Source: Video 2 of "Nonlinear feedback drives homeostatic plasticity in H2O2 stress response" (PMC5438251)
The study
The authors grow budding yeast (S. cerevisiae) in a microfluidic device that keeps the H2O2 level in the medium under control by constant replenishment, film single dividing cells, and measure how they respond to different H2O2 patterns over time.

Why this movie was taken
It is part of the basic description of the response to a sudden step of H2O2. The cells carry Yap1-GFP (green), a tagged transcription factor of the H2O2 response, and Htb2-mCherry (red), a histone that marks the nucleus. Left panel: phase contrast with the red channel. Right panel: the green channel of the same field. Orange lines are cell outlines and white lines are nuclear outlines, both from automated segmentation. Medium without H2O2 is switched to medium with 0.4 mM H2O2 at 300 min. Images every 3 min; the printed clock runs from 0 to 597 min. White bar 5 µm.

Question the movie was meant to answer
Where is Yap1-GFP in the cells before and after the switch to H2O2, and does its distribution change over time?

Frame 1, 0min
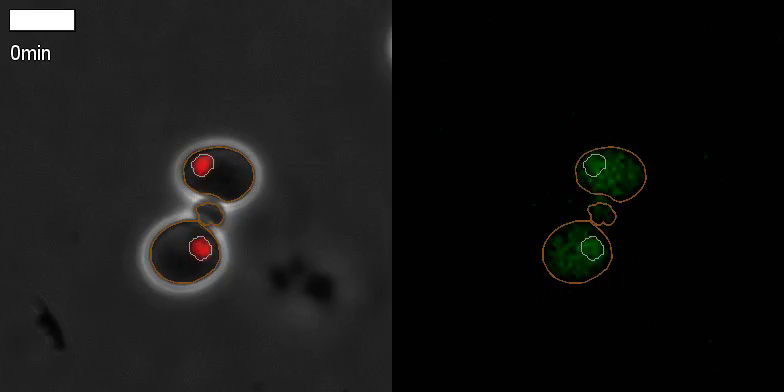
These budding yeast cells carry a peroxide-sensing circuit built around Yap1, a transcription factor that shuttles between cytoplasm and nucleus. Other work shows that without stress the exportin Crm1 keeps returning imported Yap1 to the cytoplasm. When H2O2 rises, the peroxidase Gpx3 relays oxidation to Yap1, and the resulting disulfides hide its export signal. Yap1 then builds up in the nucleus and switches on genes for peroxiredoxin, thioredoxin and other antioxidant proteins. If these lower internal H2O2 enough, Yap1 can be reduced and exported again, so its location reports both the alarm and its resolution. The step to 0.4 mM at 300 min, held by constant replenishment, will test whether cells can restore balance while the outside stress persists.

For now the cells are unstressed. Yap1-GFP is dim and spread through both large cells, with a mild enrichment in the nuclei marked by Htb2-mCherry, as expected if import and export balance while leaving some Yap1 inside. The cells also appear to be cycling: a small bud without a nucleus sits between them, its mother not clear from this frame, and each large cell holds a single compact nucleus, so neither is visibly dividing its chromatin.

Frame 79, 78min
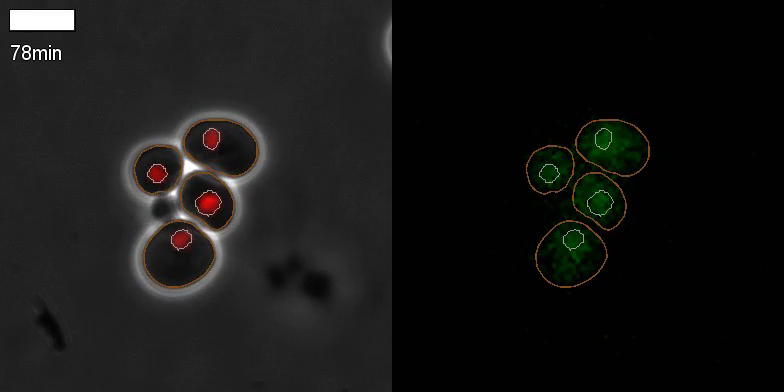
The unstressed cells complete two rounds of nuclear division, so growth and the cell cycle are running freely before the peroxide step. The lower cell proves to be the mother of the first bud, which settles the earlier uncertainty: between 12 and 27 min the bud gains a nucleus while the lower cell's Htb2-mCherry nucleus becomes smaller and dimmer, as expected when one set of chromatin is shared between two cells. The upper cell starts a bud at about 12 min and passes it a nucleus between 39 and 51 min, with the same drop in its own histone signal. By 78 min another small bud has appeared; its mother is unclear. The first daughter now has the brightest nucleus, probably because it has made new histones during DNA replication, making it one candidate.

Yap1-GFP stays dim and spread through mothers and daughters, with no lasting nuclear build-up through either division. Export therefore still seems to balance import, and both daughters contain Yap1 from their mothers or new synthesis.

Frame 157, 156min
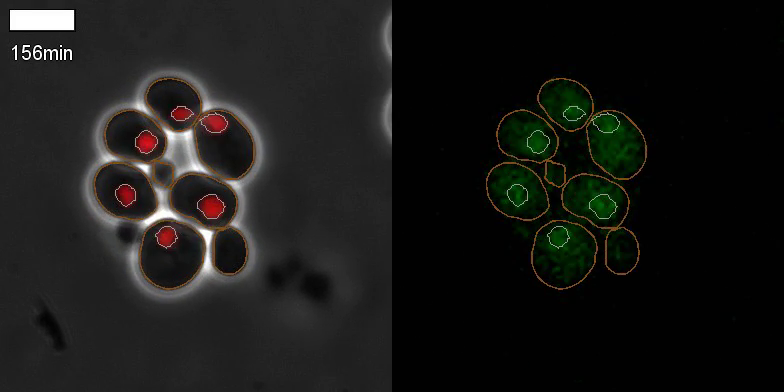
The colony keeps growing without stress, going from four nucleated cells to six through one further division of each original mother. The lower cell turns out to be the mother of the bud left unassigned at 78 min, rather than the bright-nucleus daughter: its own nucleus enlarges by 90 min, then by 105 min the bud has a nucleus and the mother's is small, dim and elongated. The upper cell buds by about 97 min, its Htb2-mCherry nucleus brightens and moves to the bud neck, probably as replication adds histone and the spindle is positioned, and chromatin splits between 153 and 156 min. These mothers therefore divide roughly every 80 to 110 min. Three buds without nuclei follow, their mothers uncertain.

The first daughter's nucleus stays bright but undivided, so brightness alone is a weak guide to its cycle stage.

Yap1-GFP remains dim and mostly diffuse, with the same mild enrichment in nearly every nucleus, a little under twice the nearby cytoplasm. Division evidently does not trigger a strong alarm, giving a steady baseline for the H2O2 step.

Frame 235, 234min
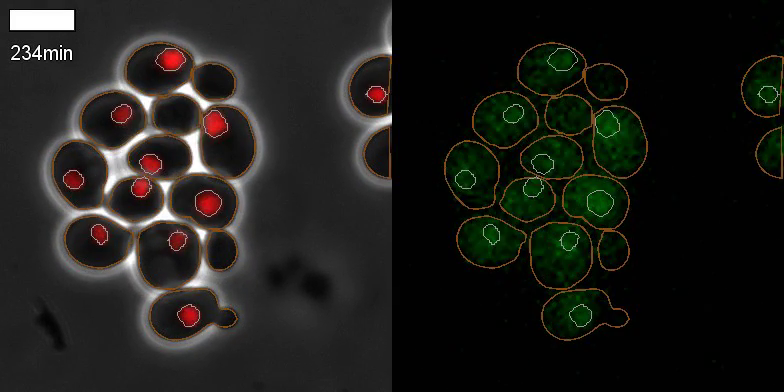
The colony is still growing and dividing freely before the peroxide step. Four nuclear divisions take this cluster from six nucleated cells to ten and settle the three open parentages. The first daughter, long bright but undivided, brings its nucleus to the bud neck by 168 min and has shared its chromatin by 183 min, consistent with replication before division. Another cell is threading chromatin through its neck into the central bud at 183 min. The lower original mother supplies the bud on its other side by 195 min, about 90 min after its previous division, and a fourth cell splits its nucleus around 207 min. By 234 min there are four new buds without nuclei, one on the daughter that received its nucleus only by 183 min, so new cells also enter the cycle promptly.

Yap1-GFP remains dim and mostly diffuse throughout these divisions. The mild nuclear enrichment, present in nearly all cells, stays below about twofold and never becomes a strong colony-wide shift, so export probably still offsets import.

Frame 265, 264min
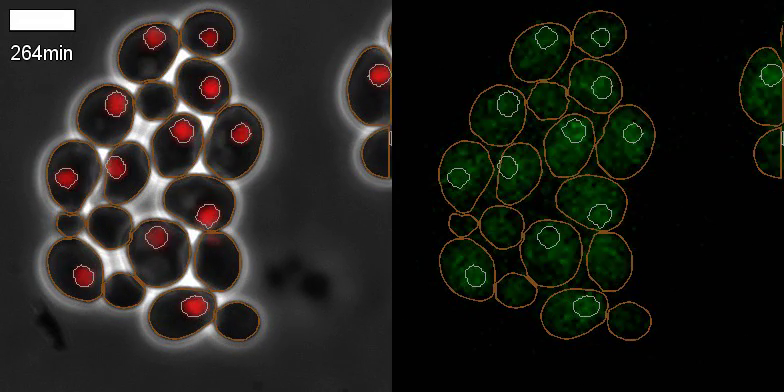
The colony keeps cycling freely, and two nuclear divisions take it from ten nucleated cells to twelve. The right-hand cell presses its nucleus to the bud neck at 240 min, with a trace of Htb2-mCherry across it, and by 243 min the upper central bud has a nucleus. The topmost cell's chromatin is stretched out by 249 min, mostly still inside the mother, and is split by 255 min. Anaphase, probably driven by spindle elongation, thus takes minutes, whereas bud growth takes tens of minutes. At 264 min another cell has its nucleus at the neck and a faint histone signal in the bud below, so it is probably that bud's mother and starting to divide.

Four new buds also appear, two by 240 min, so cells are at different cycle stages as the step nears.

Yap1-GFP remains dim and diffuse, with mild enrichment, a little under twofold, in nearly all nuclei. Export still appears to balance import 36 min before peroxide.

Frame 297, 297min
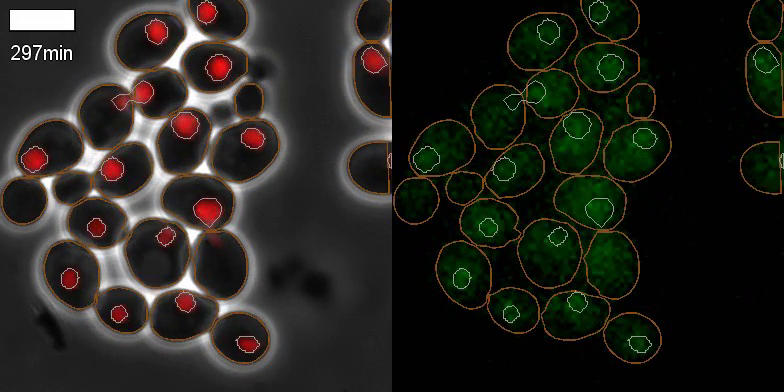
The colony is still growing and dividing just before peroxide. Three nuclear divisions are complete, taking the cluster from twelve nucleated cells to fifteen. The large lower-central cell gives chromatin to its left-hand bud by 270 min. The lower-left cell's nucleus stretches at 270 min and is shared by 276 min, and the bottom cell divides its nucleus around 285 min. In the upper-left pair, histone enters the neck at 288 min and by 297 min most of it is in the bud, still joined by a strand to the mother's portion. This could be the start of anaphase or an undivided nucleus sliding through the neck.

The right-central cell that seemed about to divide at 264 min has not: its bright nucleus has stayed at the neck for 33 min with only a faint histone trace in the bud. This may be a checkpoint delay, but the cause is not visible, and it cannot be peroxide from the switch.

Yap1-GFP remains dim and mostly diffuse, with mild nuclear enrichment in most cells, about 1.7 times the nearby cytoplasm, giving a stable baseline across cycle stages.

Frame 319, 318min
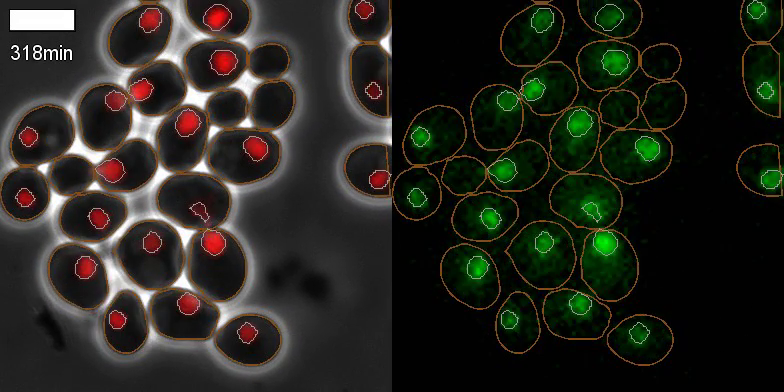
The peroxide alarm has gone off: between 315 and 318 min Yap1-GFP gathers in every visible nucleus while the cytoplasm dims. Nuclear signal roughly doubles and cytoplasmic signal falls by about a third within one 3 min step. Such a fast shift with cytoplasmic loss points to relocation of existing Yap1, as expected if oxidation via Gpx3 blocks Crm1 export while import continues. No clear rise precedes it at 315 min. The wait after the 300 min switch is probably mostly time for new medium to reach the chamber, since the cells then respond almost together. Yap1 concentrates in recently divided cells and in those whose nucleus is pressed to or through a bud neck, so the response does not depend on cycle stage.

Before the alarm, mitosis continued in the left pair, which shares its chromatin by 306 to 309 min, giving sixteen nuclei. Two other pairs do not clearly divide. In the stalled right-central pair, most histone passes into the bud between 303 and 309 min, leaving only a faint streak in the mother; either segregation is very uneven, or an undivided nucleus has moved through the neck. The upper-left pair stays joined at the neck, its bridge thinning at 318 min.

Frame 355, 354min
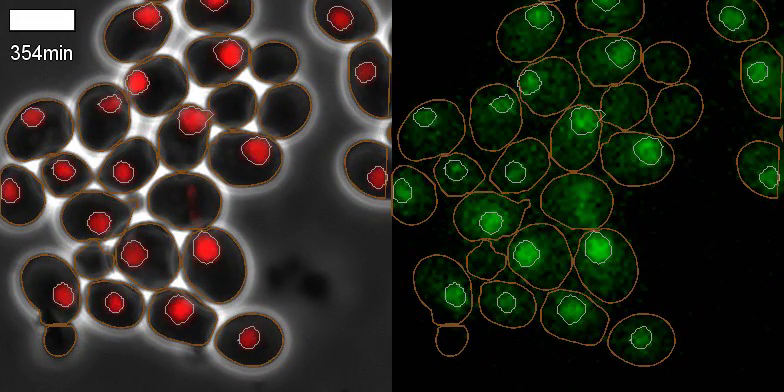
The cells hold the Yap1 alarm for about 25 min and then begin to wind it down although the peroxide is still supplied. Nuclear Yap1-GFP stays near its peak until about 345 min and then falls, while the cytoplasm slowly regains signal. At 354 min the alarm is only partly resolved: every measured nucleus still stands at more than twice its cytoplasm, with a typical contrast roughly midway between peak and baseline. Entry took minutes, whereas this return takes tens of minutes, consistent with peroxidases and other scavengers lowering internal H2O2 until some Yap1 is reduced and exported. Reducing power itself is not seen here.

Growth slows at the same time. Tracked cells together expand at roughly 12% per hour after the alarm, against more than 25% before the switch, and in a companion movie of the same step mean growth rate falls steeply over this interval. The cycle does not stop at once: a second left-side pair divides its nucleus at 321 to 324 min and small buds emerge, though the one on the left-central cell barely enlarges after 330 min.

The upper-left pair's histone stays joined at its neck and looks parted only at 354 min. The stalled right-central mother keeps just a faint streak inside a broad Yap1 patch, which may be a thin nuclear extension reaching back from the bud.

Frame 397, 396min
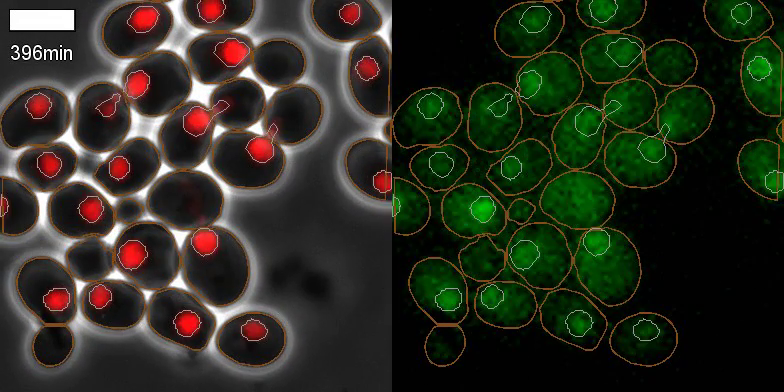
The cells have ended the strong Yap1 alarm while the medium still carries peroxide. Nuclear contrast keeps falling and by 381 to 396 min is about 1.9 times the nearby cytoplasm, close to its level before the switch, so export again roughly matches import. The nuclei themselves are still about one and a half times brighter than before the switch, because the cytoplasm has regained Yap1-GFP and more; new Yap1 synthesis could add to both. This suggests that scavenging now offsets the inflow, with the outside dose unchanged. The left-central cell has the brightest nucleus at 396 min, but its cytoplasm is bright too, and its contrast is only a little above its own unstressed level.

Growth is at its lowest and only starting to return: tracked cells barely expand between 366 and 390 min. The left-central cell's stalled bud enlarges from about 375 min, and another small bud appears nearby by 396 min.

Mitosis remains slow. Two mothers in the upper right send faint histone into their buds from about 375 to 381 min, yet most is still on the mother side at 396 min. In the upper-left pair, histone bridges the neck again at 360 to 375 min, so the apparent parting was not lasting. In the right-central mother the histone streak almost vanishes by 378 min, then faintly returns, while its Yap1 patch disperses.

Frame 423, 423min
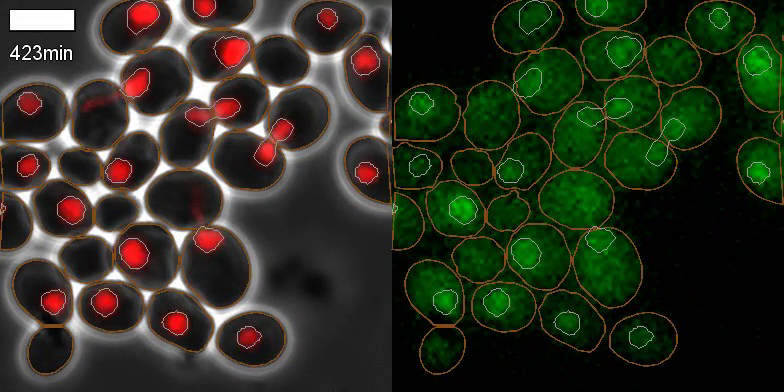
The colony has settled into a new near-balance under constant peroxide: Yap1-GFP stays mostly diffuse, with nuclear contrast near its pre-switch level, so scavenging probably keeps pace with inflow. Overall signal is higher than before the switch, in cytoplasm and nucleus alike. The left-central cell and one at the right edge have the brightest nuclei, but their cytoplasm is also bright and their contrast, roughly 1.6 to 2.3, lies within the colony's range. They may contain more Yap1 rather than still sounding the alarm.

Growth is returning and mitosis goes on with it. The left-central cell's bud enlarges steadily, as does the newer bud above it. The two upper-right mothers finally move substantial chromatin into their buds, the left one between 405 and 408 min, the other by 414 min. Both still show histone meeting at the neck at 423 min, over 40 min after it began crossing, against minutes before stress. Slow spindle elongation or a checkpoint could explain this.

The right-central mother and the left partner of the upper-left pair show only faint, shifting histone streaks, which could mean unequal segregation or a nucleus lying mostly in the partner cell. In other work, cells held in metaphase with the nucleus through the neck keep such a narrow chromatin tail in the mother (PMC5365125). Without a compact nucleus, their diffuse Yap1 cannot be read as adaptation.

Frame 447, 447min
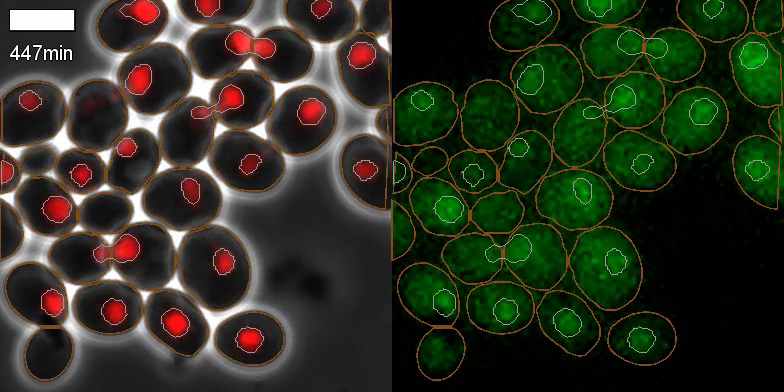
The cells are completing mitoses held up under peroxide. In the right-central pair, whose mother had shown only a histone streak, the nucleus in the bud lengthens at 441 min, and by 447 min both cells hold a separate compact nucleus. Segregation had therefore not been unequal: most of an undivided nucleus had probably sat in the bud, with a thin extension reaching back, for more than two hours before it divided within about 6 min. The upper-left pair, still unresolved, may be in the same state.

The right-hand of the two slow upper-right mothers also separates its chromatin by 447 min, its nucleus stretching at 441 to 444 min; the left one is still joined at the neck. Two further mothers, one near the top and one lower-central, begin passing histone into their buds around 429 to 435 min and are still connected. By contrast, a left-side cell elongates its nucleus at 426 min and has divided it by 435 min, so anaphase can run near its pre-stress speed under constant peroxide.

Growth picks up at the same time. Yap1-GFP stays mostly diffuse, with nuclear contrast near its pre-switch level, so the near-balance persists through these divisions.

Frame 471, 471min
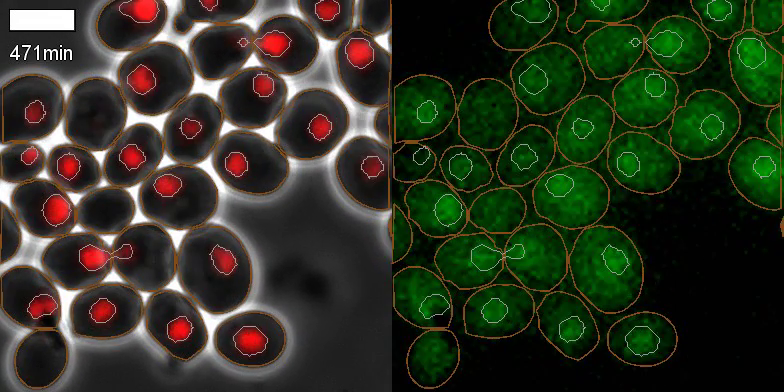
Under constant peroxide, several cells are still slow to separate their chromatin, and two behave as if an undivided nucleus is moving through the neck. In both the top and the lower-central pair, most Htb2-mCherry shifts from one cell to its partner between about 450 and 465 min, leaving only a small remnant behind. This looks like transit without separation. In other work, yeast held before anaphase keep a nucleus spanning the neck whose chromatin shifts between mother and bud every 5 to 15 min, apparently pulled by cytoplasmic microtubules from both sides (PMC5365125), which may be happening here. The upper-left pair, one cell almost histone-free, fits the same state.

Mitosis can still finish: the last of the two slow upper-right mothers separates its chromatin by 453 min, and both nuclei are compact by 459 min. A small left-side bud also gains a nucleus by 459 min, while the left-central cell's large bud still has none.

Yap1-GFP stays mostly diffuse, with nuclear contrast at or slightly below its pre-switch level, so these mitotic delays persist without a renewed colony-wide alarm.

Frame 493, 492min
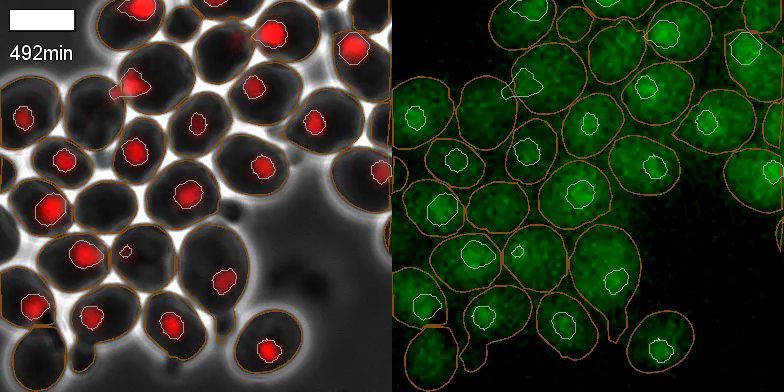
The cells keep starting new cell cycles under constant peroxide, while several older mitoses remain unresolved. Between about 480 and 492 min at least three cells along the colony's lower and right side push out buds: the lower cell first, then the large cell to its right and the central cell above. Each still has one compact nucleus. Polarised growth and cell-cycle entry are therefore working again, and the persistent block seems to lie in chromatin separation.

The upper-left pair now supports the idea of an undivided, moving nucleus: its Htb2-mCherry nucleus presses toward the neck from 477 min, draws back by 489 min, then extends through it at 492 min. In the top pair, histone reaches across the neck repeatedly without dividing. Pulling by cytoplasmic microtubules on a nucleus held before anaphase would fit, though no spindle or microtubule is visible. The lower-central remnant stays faint.

Yap1-GFP remains mostly diffuse, with nuclear contrast no higher than before the switch, so bud emergence triggers no new alarm.

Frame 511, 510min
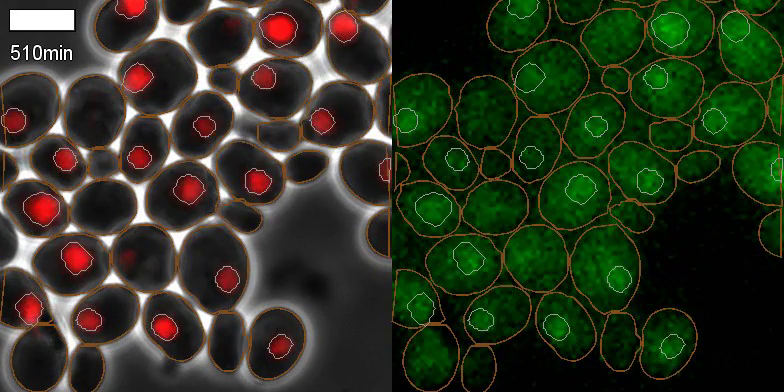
The cells are growing buds vigorously under constant peroxide, while the held-up mitoses make no progress. Buds that were mere nubs on two right-central cells at 492 min reach roughly 3 µm long by 510 min, and the buds on the lower, large and central cells keep enlarging. Further buds emerge among the left-side cells from about 498 min and on an upper-right cell from about 504 min. Each budding mother keeps one compact nucleus, so secretion and polarised growth are evidently well supplied.

No nucleus divides. In the upper-left pair the nucleus retracts by 495 min, reaches for the neck again at 504 to 507 min, then rounds up; the top pair does the same around 501 min. This back-and-forth within minutes strengthens the case for pulling on an undivided nucleus. The left-central cell's large bud still has no visible nucleus, so growth has outrun chromatin segregation there too.

Yap1-GFP stays mostly diffuse with modest nuclear enrichment, so adaptation holds.

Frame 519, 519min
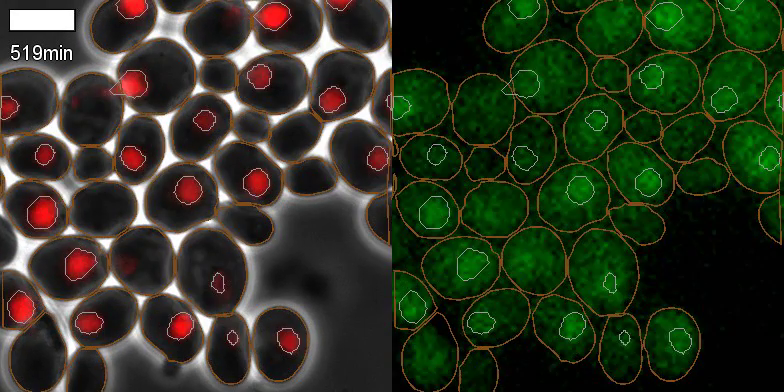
A cell adapted to constant peroxide completes a prompt chromatin separation, so the mitotic block is not general. The large lower-right cell's nucleus reaches the neck by 513 min and stretches at 516 min as faint histone appears in the bud below. By 519 min small, dim Htb2-mCherry nuclei sit apart in mother and bud, as expected when chromatin is shared. This takes roughly 3 to 6 min, close to the pre-stress pace. Its bud grew under peroxide, whereas the stuck pairs started crossing earlier. Cells that begin a cycle after adapting may therefore escape whatever holds the older ones, perhaps damage or a checkpoint, though one division cannot show this.

The upper-left pair's nucleus again extends into the neck at 519 min, and the top pair's points toward its partner from 516 min; neither separates. Buds on the upper right keep enlarging.

Yap1-GFP remains mostly diffuse, including in the dividing cell, so this mitosis runs without a renewed alarm.

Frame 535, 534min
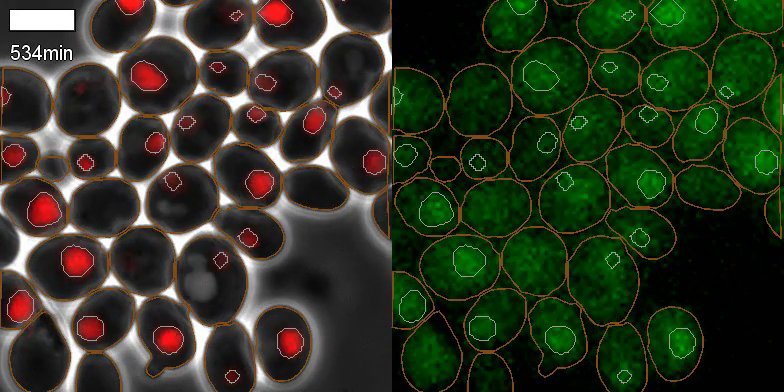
Cells that budded under constant peroxide now divide their chromatin in quick succession, strengthening the idea that cycles begun after adaptation escape the old block. Three nuclei lengthen together at 525 min. The left-hand one reaches its bud almost immediately; the two central ones have chromatin in theirs by 528 to 531 min. An upper-right nucleus stretches at 531 min, and its small bud holds one by 534 min. Each leaves a smaller, dimmer Htb2-mCherry nucleus in the mother, as expected when chromatin is shared, and separation takes about 3 to 6 min, close to the unstressed pace.

Another cell, at the far right, differs: from 528 min most of its chromatin passes into its large bud, leaving only a faint remnant behind, more like nuclear transit than separation. The upper-left nucleus has retreated into its cell by 522 min, and the top pair's still reaches through the neck, without dividing.

Yap1-GFP stays mostly diffuse, including in the dividing cells, so these mitoses raise no visible new alarm.

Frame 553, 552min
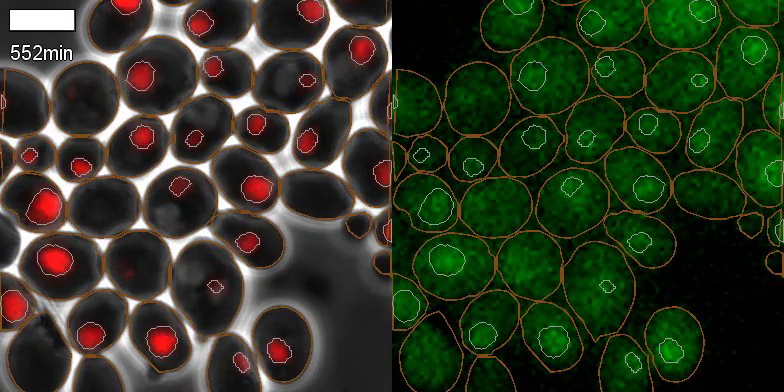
The chromatin block is releasing in some cells under constant peroxide, so at least part of it is reversible. In the top pair, the Htb2-mCherry nucleus that had reached across the neck since about 430 min pushes through at 540 min and is shared at 543 min, with two compact nuclei well apart by 552 min. Once it starts, separation takes only minutes. This fits release from a hold before anaphase, perhaps a checkpoint, better than a slow spindle.

The far-right pair shows that transit can give way to division: its chromatin, which had moved mostly into the bud, stretches back between both cells at 537 min and forms two nuclei by 540 min. A small left-edge bud, grown under peroxide, also gains a nucleus by 549 min.

Release is not general. The upper-left nucleus visits the neck at 540 to 543 min and retreats, the lower-central pair keeps only a faint remnant in one partner, and the left-central cell's large bud still shows no nucleus.

Yap1-GFP stays mostly diffuse with modest nuclear enrichment, so these releases follow no visible change in the alarm.

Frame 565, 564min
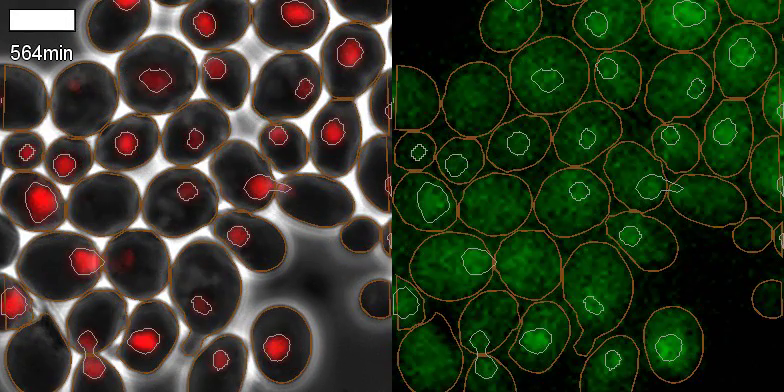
Under constant peroxide, another pair's nucleus comes to straddle its neck while older hold-ups persist. In the lower-left cell, a compact nucleus reaches through the neck into its bud at 558 min, and by 561 min the Htb2-mCherry signal has two similar lobes. They are still joined by a narrow waist at 564 min, which could be the start of anaphase or an undivided nucleus caught across the neck. This bud emerged around 480 to 483 min, well after Yap1 had left the nuclei, so a cycle begun after adaptation does not guarantee the 3 to 6 min separation seen in other cells. In the right-central pair, the nucleus presses against the neck at 561 min and sends a thin extension into the elongated, nucleus-free bud at 564 min. This may be anaphase or another transit.

The pair just above the lower-left one shows why neck contact alone is not enough: its bright nucleus touches the neck at 558 min, draws back by 561 min and returns by 564 min, while its partner keeps a faint remnant. Pulling on a nucleus held before anaphase remains plausible.

Right-edge buds reach about 3 µm. Yap1-GFP stays mostly diffuse with modest nuclear enrichment, so adaptation holds.

